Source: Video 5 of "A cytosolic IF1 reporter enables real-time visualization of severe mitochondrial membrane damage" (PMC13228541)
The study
The authors wound the epidermis of living, immobilised adult C. elegans, mainly with a UV laser, and film mitochondria together with fluorescently tagged proteins of the IF1 family (ATP synthase inhibitors).

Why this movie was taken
It tests two IF1 family proteins from which the mitochondrial targeting sequence (MTS) was deleted, both expressed in the adult epidermis and tagged with GFP (green). Left panel, labelled cMAI-2: worm MAI-2 without its MTS. Right panel, labelled cATP5IF1: human IF1 without its MTS. In both, magenta is TOMM-20::mKate2, marking the mitochondrial outer membrane in the epidermis; overlap of green and magenta looks white. Spinning-disk confocal; laser-wound movies in this paper are single planes with one frame before wounding. The printed clock runs from -00:05 to 14:55, read here as min:s with the wound at about 0. With 181 frames this means about 5 s per frame, although the caption says 5 frames per second. Scale bar 10 µm.

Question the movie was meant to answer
How are these two MTS-deleted proteins distributed relative to mitochondria before and after a laser wound, and does this change over time or with position?

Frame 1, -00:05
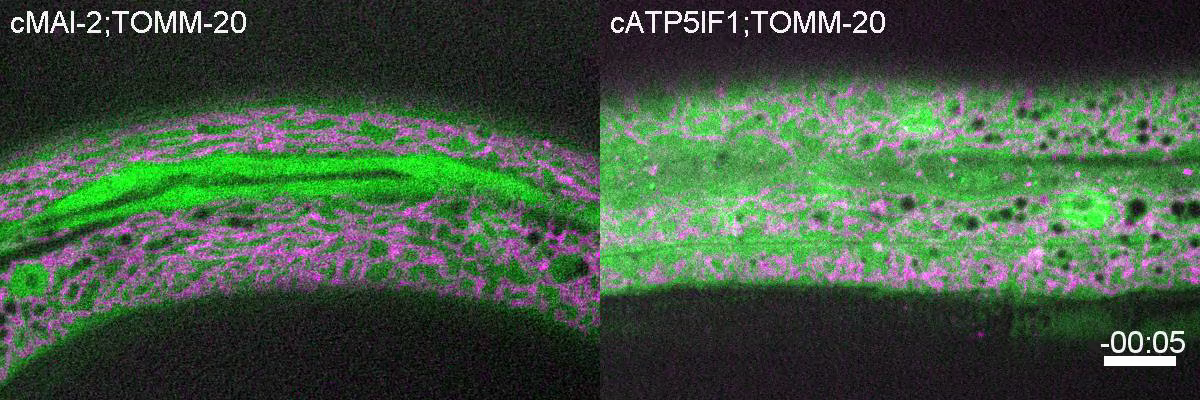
The adult *C. elegans* epidermis is largely a syncytium, hyp7, in which many nuclei share one cytoplasm beneath the cuticle, so a local membrane break can affect organelles well beyond it. Full-length MAI-2 and human IF1 normally enter the mitochondrial matrix and restrain ATP hydrolysis by ATP synthase when the proton gradient fails. Without the MTS, both should remain in the cytosol, like the worm's second IF1 protein MAI-1, which naturally lacks an MTS and fills cytoplasm and some nuclei (PMC5568743). Other work shows that epidermal wounding admits calcium and makes mitochondria fragment and release ROS; this experiment asks whether damage brings these cytosolic proteins to mitochondria, and how far from the wound.

Before wounding, both proteins are indeed mainly cytosolic. GFP fills the spaces between mitochondria, while TOMM-20 outlines a dense network of short tubules with little GFP enrichment. cMAI-2 is brightest in a lengthwise strip without TOMM-20, most likely the seam. This need not be poor in mitochondria, because the TOMM-20 reporter is driven by a hyp7 promoter and would leave seam mitochondria unmarked. cATP5IF1 is more even but also concentrates in rounded bodies, one with a dark centre, which are probably nuclei with a nucleolus, reachable by such a small protein. Dark round vesicles, perhaps lipid droplets, exclude both markers. Some pale overlap along cATP5IF1 mitochondria could be weak association, or simply cytosol blurred into the same optical section.

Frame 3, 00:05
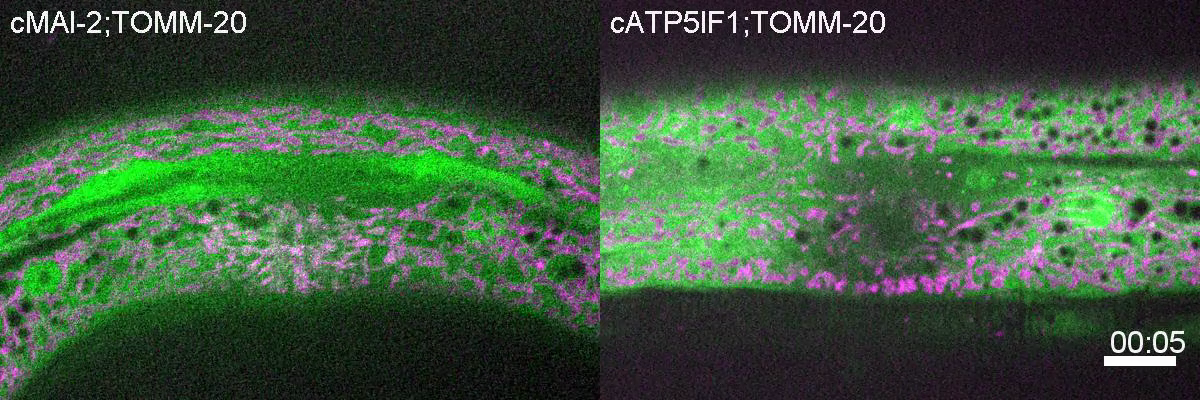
The laser has breached both epidermises, and cMAI-2 first surges as a cytosolic pulse. At 00:00 GFP rises by about 60% on one flank of a round hole, between mitochondria as well as over them, just as the cMAI-2-rich strip beside the wound dims. By 00:05 the pulse is fading at its source and spreading along that flank. Seam cytosol spilling into hyp7 through a torn boundary would explain this, though the strip's vanished dark slit also suggests some tissue or focal shift. Beneath the pulse, cMAI-2 begins to follow TOMM-20 along radially arranged tubules around the wound, reversing its earlier exclusion; the spaces between them are still bright, so binding is only just emerging. Farther along the worm the two markers stay separate, which suggests a short-range trigger such as permeabilisation or depolarisation. In companion recordings from this study, mitochondria around such wounds lose matrix GFP and membrane potential at once. cMAI-2 may bind the mitochondrial surface or enter through damaged membranes to reach ATP synthase; this resolution cannot tell.

cATP5IF1 instead disappears from a spreading zone around its wound, where mitochondria become shorter and more separate but remain TOMM-20-positive with little GFP. Shortening has also begun well beyond that zone. Leakage, dilution by incoming fluid and laser bleaching could all contribute to the loss. The small dark hole at the cMAI-2 wound has already filled in.

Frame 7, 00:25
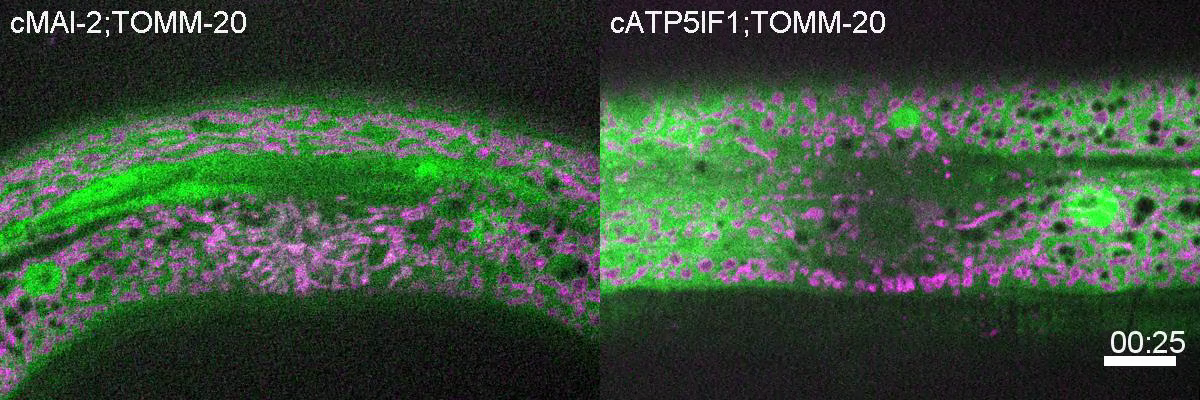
Mitochondria well beyond both wounds are rounding up. By about 00:10 many TOMM-20-labelled tubules in the cATP5IF1 epidermis have become separate rings, and distal mitochondria in the cMAI-2 animal follow, while those across its seam-like strip stay mostly elongated. Rings with resolvable lumens suggest swelling as well as fragmentation, probably driven by calcium or osmotic change spreading through the syncytium. In other work on this epidermis, wound-induced fragmentation needs cytosolic calcium and MIRO-1 rather than DRP-1, and UV laser wounds widen the fragmented region (PMC7044169).

This shape change does not itself recruit either protein: distal rings remain GFP-poor inside and out, including those bathed in abundant cATP5IF1. Around the cMAI-2 wound the cytosolic pulse has dissipated, so the spaces between mitochondria darken and the GFP held on them stands out. These mitochondria remain more tubular and radially arranged, so cMAI-2 seems to need a stronger local signal. Whether its binding helps preserve their shape is untested here.

cATP5IF1 remains depleted at its wound. One probable nucleus in the depleted strip fades while others stay bright, favouring continued leakage over simple laser bleaching, although focus could contribute.

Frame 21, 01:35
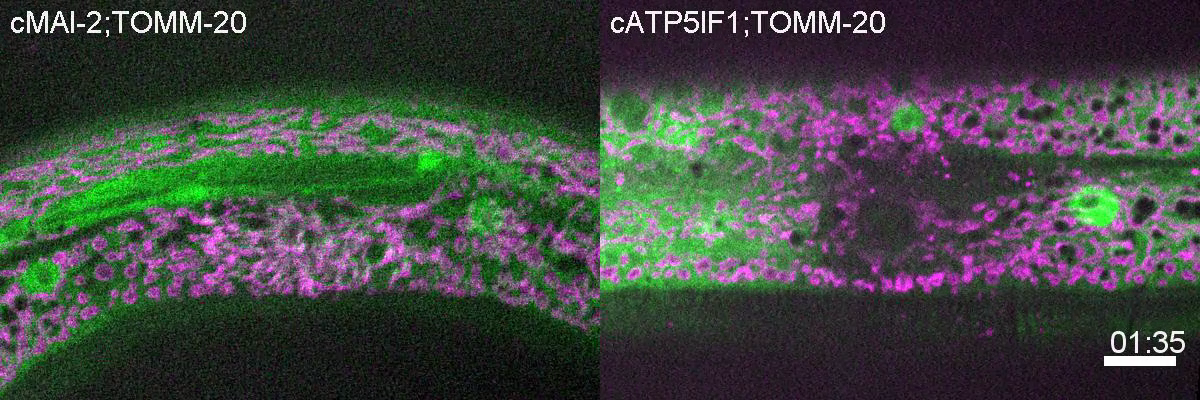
CMAI-2 is consolidating on the mitochondria around its wound. They form a finer, radially arranged mesh, and the GFP on them roughly holds while the cytosol between them keeps darkening, so the overlap stands out more than at 00:25 even though the whole area looks dimmer. Bound cMAI-2 is thus retained, probably still loading, as the free pool falls. More distal mitochondria become clearer, wider rings without gaining GFP. A minute of continued swelling therefore still does not recruit cMAI-2, supporting a separate, local trigger.

cATP5IF1 continues to leave the cytosol on both flanks of its wound, more on the side with the large bright nucleus-like body, yet mitochondria there remain GFP-poor. That body stays bright as the surrounding cytosol dims, suggesting slow exchange or retention and continuing cytosolic leakage, though display saturation could hide its loss and bleaching probably contributes. Long tubules persisting near the wound shorten into separate ovals, so fragmentation is still finishing there. The mitochondria-free wound centre remains open, with no clear repopulation.

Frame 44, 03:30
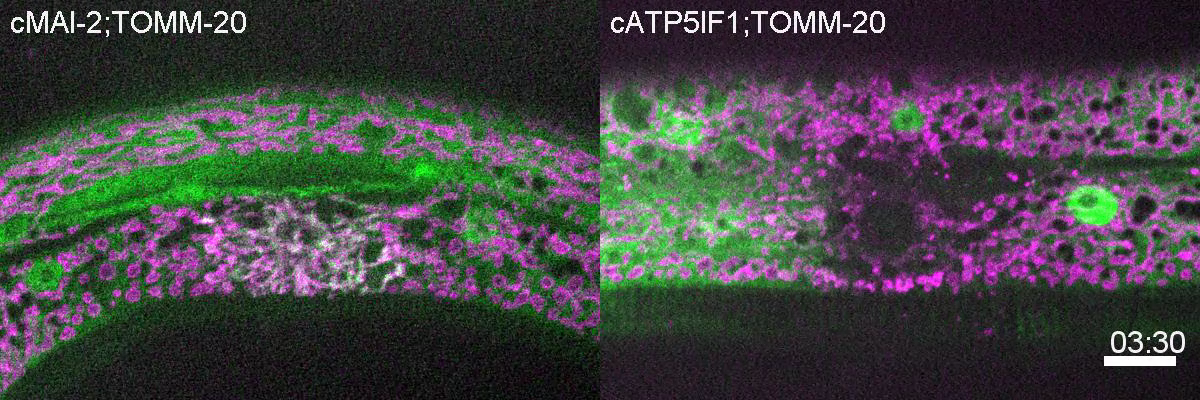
CMAI-2 is loading strongly onto the mitochondria at the wound. GFP contrast over the radial mesh nearly doubles in these two minutes on the stronger half, most clearly in thick, branched strands at one edge, while the cytosol between them stays dark. The patch barely widens, and the swollen rings beyond it remain GFP-poor despite surrounding cMAI-2. Recruitment thus looks like accumulation on an early-committed set of mitochondria, probably those damaged or depolarised near the breach, rather than a spreading wave. A thin GFP line without TOMM-20 also brightens along the edge of the neighbouring strip, facing the wound. It probably marks seam mitochondria, which the hyp7 reporter would not label, so the response may cross into the adjacent cell. cMAI-2 dims in the nearby strip and nucleus-like bodies, which could reflect supply to these sites, leakage or bleaching.

cATP5IF1 shows nothing as strong, but GFP is beginning to follow TOMM-20 faintly on a few mitochondria at the border of its depleted zone. Its cytosolic pool thins further on the side with the large nucleus-like body, which stays bright around a dark, probable nucleolus. Cytosolic GFP remains abundant on the opposite flank, yet mitochondria farther along it stay GFP-poor, so available protein alone does not recruit. The wound centre remains without mitochondria.

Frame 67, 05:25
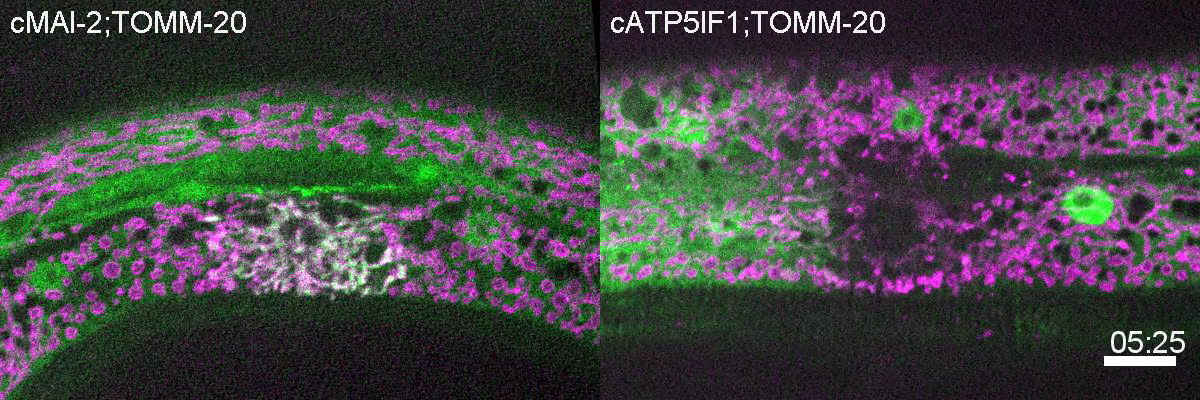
The cMAI-2 wound response is still deepening in place rather than spreading. GFP gains over TOMM-20 on the central mesh and the thick strands at one edge, while mitochondria at the opposite edge of the same patch stay mostly TOMM-20-dominated. Commitment to the patch was therefore early, but loading within it is slow and uneven, perhaps because damage, depolarisation or access to ATP synthase differs between mitochondria. GFP itself rises while TOMM-20 stays nearly level, so reporter bleaching does not explain the change, and neighbouring rings outside remain GFP-poor after five minutes of swelling. The line along the edge of the neighbouring strip almost doubles in contrast over the same minutes and spans about the same stretch as the patch. This fits probable seam mitochondria responding to the same local damage.

cATP5IF1 changes only modestly. Its cytosolic pool thins slightly on the GFP-rich flank, and the depleted zone does not refill from it, as free diffusion through a continuous cytoplasm would predict; a barrier or continuing leakage probably maintains that step. Pale lines along tubules bordering that zone strengthen a little as the cytosol around them dims, which favours weak binding over blurred cytosol. Mitochondria have not repopulated the wound centre.

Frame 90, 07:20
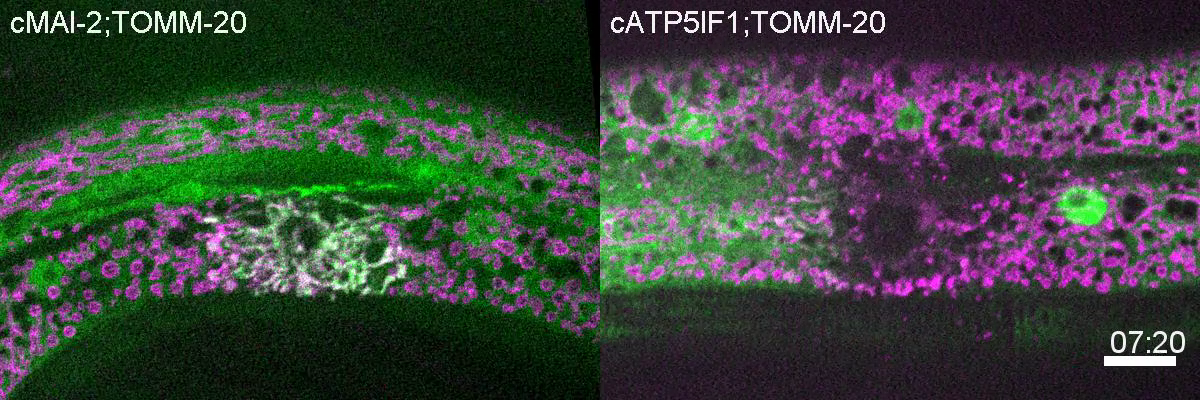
CMAI-2 is still loading, but more slowly. GFP over the stronger half of the wound mesh gains about another sixth in contrast across these two minutes, and the patch still does not extend to the swollen rings beside it. The overall brightening at 07:20 itself is misleading, because the GFP background outside the worm rises too, yet the gain is present in the neighbouring time points. A mobile cytosolic pool remains around the GFP-poor rings, so supply does not set the boundary; a stable difference between mitochondria, such as membrane damage or depolarisation, probably does. Strands converge on a small GFP-poor gap at the position of the hole seen at 00:00, so it marks the breach, and the TOMM-20-positive fragments within it are fading.

cATP5IF1 keeps thinning in the cytosol of its GFP-rich flank, through slow leakage or bleaching. A few mitochondria there, next to the depleted zone, keep gaining GFP relative to that cytosol. This favours weak local binding over blurred cytosol, but it is nothing like the cMAI-2 patch. Mitochondria farther along stay GFP-poor, and the wound centre is still not repopulated.

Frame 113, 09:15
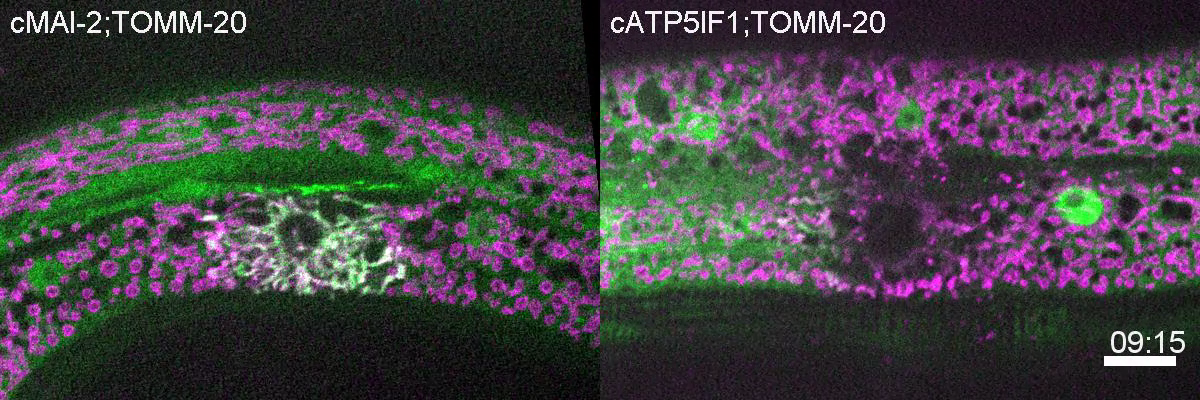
CMAI-2 loading continues only slightly, but the wound beneath it is being remodelled. The gap at the breach becomes a rounder, emptier space over these two minutes, as a strand crossing it recedes and cMAI-2-positive mitochondria line its rim. In other work, actin gathers around epidermal wounds in this worm; similar cytoskeletal rearrangement could push mitochondria aside, but a swelling vacuole or slight focal shift could look the same. The patch boundary does not move, and the swollen rings outside remain GFP-poor. Short-lived rises in overall GFP are display changes, not new recruitment.

On the GFP-rich flank of the cATP5IF1 wound, remaining tubules give way to separate ovals and rings, so fragmentation is still spreading there. Pale overlap stands out mainly on a few mitochondria bordering the depleted zone, and their GFP has itself risen since 07:20. This strengthens the case for weak, wound-proximal binding of cATP5IF1, though most nearby mitochondria stay GFP-poor. The wound centre remains free of mitochondria.

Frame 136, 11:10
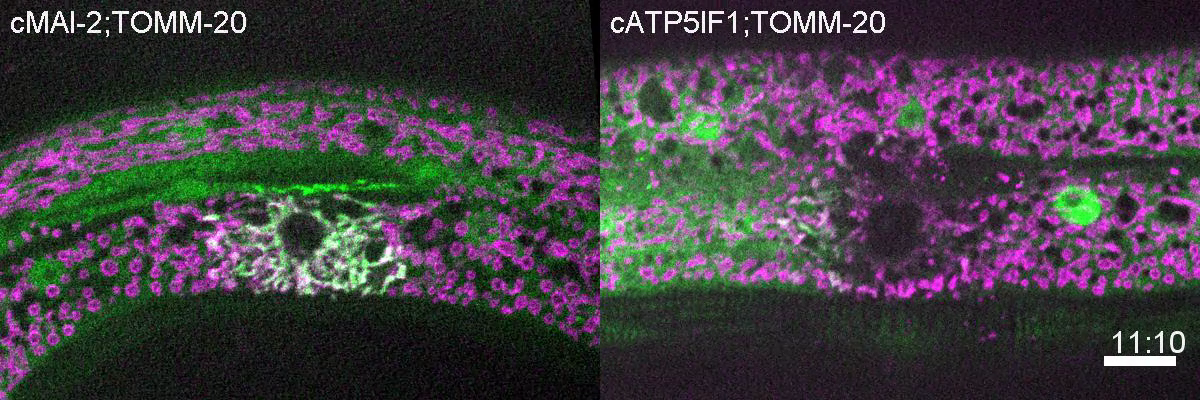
The cMAI-2 wound finishes clearing its centre while the boundary of recruitment stays fixed. The last TOMM-20-positive fragments inside the gap fade by about 11:00, leaving a round, smooth-edged space roughly 6 µm across at the original breach, lined by mitochondria that still gain a little cMAI-2. The surrounding mesh barely moves, so a general focal shift is unlikely. The round outline fits an expanding vacuole or a cleared cytoplasmic domain, perhaps shaped by actin, but neither is labelled. The swollen rings outside the patch remain GFP-poor after eleven minutes.

The GFP-rich line along the edge of the neighbouring strip still carries little TOMM-20 and is slightly brighter. It most likely marks mitochondria of the adjacent seam cell, which the hyp7 TOMM-20 reporter would not label, so it suggests recruitment beyond hyp7 without proving it.

cATP5IF1 recruitment is slowly increasing. Its cytosolic pool on the GFP-rich flank barely changes, yet the pale mitochondria bordering the depleted zone become brighter in GFP. The wound centre is still unrepopulated.

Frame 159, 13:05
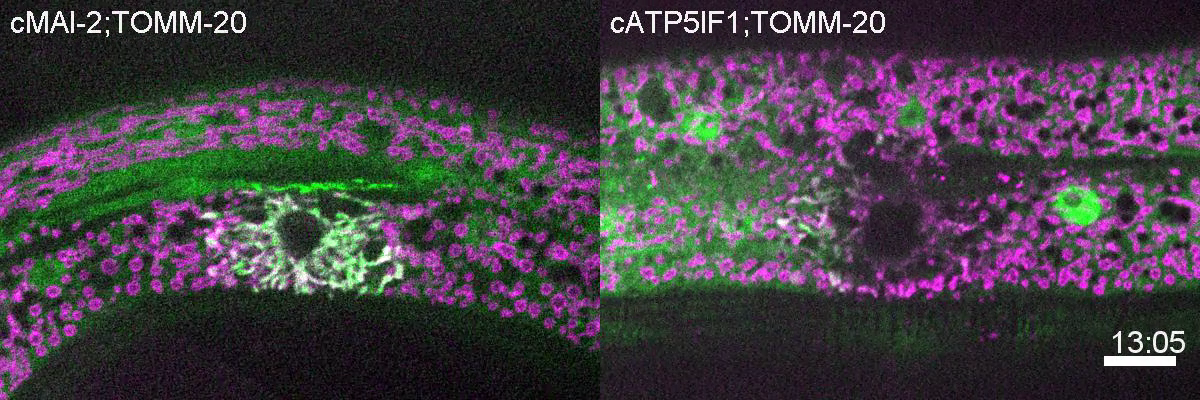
The cMAI-2 response is near its plateau, while cATP5IF1 is still accumulating. cMAI-2 stays on the mitochondria lining the cleared wound centre and gains only a little more GFP, and that space neither widens nor refills. At the patch edge, loaded mitochondria sit within a few micrometres of GFP-poor swollen rings, and those rings barely move over two minutes. Limited mixing probably helps keep the boundary sharp, but cytosolic cMAI-2 still reaches the rings, so the mitochondria themselves must differ.

cATP5IF1 thins a little further in its GFP-rich flank, yet the small group of pale mitochondria bordering the depleted zone gains contrast. Mitochondria just inside the depleted zone show a fainter rise. This is better explained by slow binding than by trapped cytosol. The brightest ones lie where wound proximity and available cATP5IF1 coincide: distal mitochondria may lack the trigger, while those on the depleted side may lack protein, so leakage could account for part of the contrast with cMAI-2.

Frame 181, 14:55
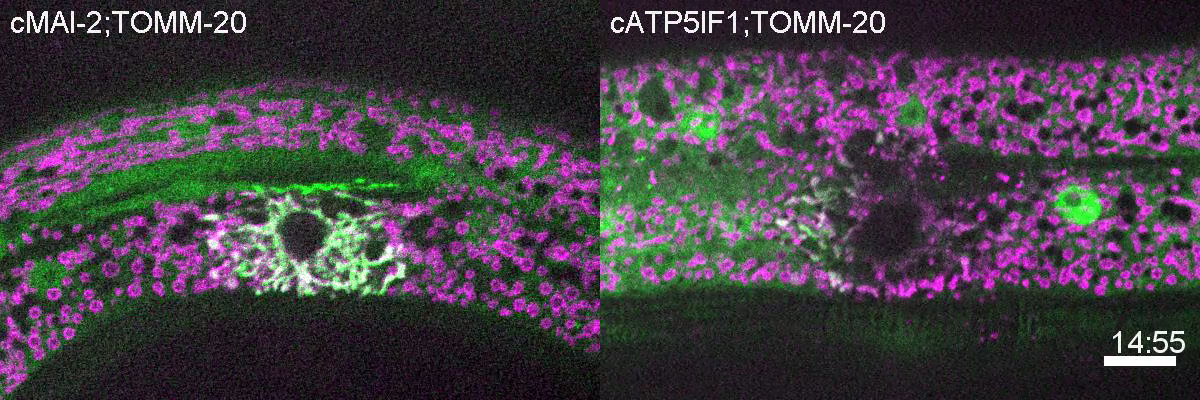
CMAI-2 is close to a plateau, with only a slight further gain, while cATP5IF1 is still slowly loading. cMAI-2 remains on the mitochondrial mesh lining the cleared wound centre, which neither refills nor clearly enlarges. Loading falls with distance: GFP dominates near the rim, TOMM-20 gains weight in mixed mitochondria at the patch edge about 14 µm from the breach, and swollen rings beyond stay GFP-poor. A damage threshold near the breach, perhaps membrane permeabilisation or depolarisation, would explain this, but neither was measured here.

cATP5IF1 keeps its weaker, mostly one-sided association. Pale mitochondria beside the depleted zone continue to brighten, and fainter overlap appears on some inside it, while most others stay GFP-poor. Its cytosol is not visibly replenished, and the wound centre remains without mitochondria.

Across the movie, then, both proteins start mainly cytosolic; cMAI-2 begins to associate locally within seconds and builds over minutes, while cATP5IF1 does so sparsely, becoming detectable at about three minutes and still rising at the end. The MTS is therefore not required for wound-site association, but whether the proteins reach ATP synthase inside is unresolved. With one animal each and unequal leakage, the contrast need not reflect different affinity.

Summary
The adult epidermis is largely a syncytium, so a local breach can affect distant mitochondria. At -00:05, cMAI-2 and cATP5IF1 are mainly cytosolic between TOMM-20-labelled tubules, as expected without an MTS. At 00:00, a cytosolic pulse of cMAI-2 floods one flank of its wound and fades within about 15 s, perhaps spilled from the seam. By 00:05 cMAI-2 begins to follow TOMM-20 around the wound, while cATP5IF1 is lost from a zone around its own, probably through leakage with some bleaching. From about 00:10, many mitochondria beyond the wounds round into rings that persist to 14:55, suggesting swelling and fragmentation, perhaps from calcium or osmotic stress. These rings stay GFP-poor. cMAI-2 loading builds without a reversal, mostly before about 07:20 and then towards a plateau, within a fixed patch about 27 µm wide. A matching line without TOMM-20, probably seam mitochondria, loads alongside. A round, mitochondria-free space about 6 µm wide clears at the breach by about 11:00. cATP5IF1 labels a few mitochondria beside its depleted zone, detectably by 03:30 and still rising at 14:55. Recruitment therefore seems to need a local mitochondrial change, probably sustained depolarisation or membrane damage, which was not measured here. In companion recordings, matrix marker and membrane potential vanish around such wounds, and MAI-1 loads mitochondria that stay depolarised but not those that recover.

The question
The movie answers the distribution question clearly for cMAI-2 and partly for cATP5IF1. Both are mainly cytosolic before wounding (-00:05). cMAI-2 begins joining wound-proximal mitochondria by 00:05, intensifies in place (strongest from 01:35 to 07:20) and remains at 14:55; distal mitochondria stay GFP-poor. cATP5IF1 associates later and weakly (03:30 to 14:55), mostly on the side that kept its cytosolic pool. Both associations thus depend on position, and neither requires the MTS. A single plane cannot show whether the proteins sit on the surface or reach ATP synthase inside. With one animal each, different wounds and unequal GFP loss, the contrast between proteins is not a measure of affinity.

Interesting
1. Mitochondria that load cMAI-2 stay tubular or mesh-like, while GFP-poor neighbours become rings; the few cATP5IF1-positive ones also look more branched. Ruptured mitochondria may be unable to swell, or binding may preserve shape. The association is clear for cMAI-2, its cause unknown. Combine a potential dye, a matrix marker and electron microscopy, and repeat without cMAI-2 or with an ATP synthase-binding mutant.

2. cATP5IF1 remains stepped across its wound for 15 minutes, although the epidermis should share cytoplasm. A barrier, continuing leakage or a tissue boundary could maintain it. I am moderately sure of the step but not its cause. Test with photoactivated cytosolic protein, a membrane marker and z-stacks.

3. The round space clears gradually at the original cMAI-2 breach, from about 04:00 to 11:00, suggesting a vacuole or an actin-rich repair domain. The clearing is clear, its identity a guess. Image actin and membrane markers, and inhibit actin assembly.

4. The GFP line without TOMM-20 strengthens with the patch and faces it along the neighbouring strip. I am fairly sure of the timing; seam mitochondria are the likely identity. In other work, wounding fragments mitochondria in both hyp7 and adjacent seam cells (PMC7044169). Test with a seam-expressed outer-membrane marker.

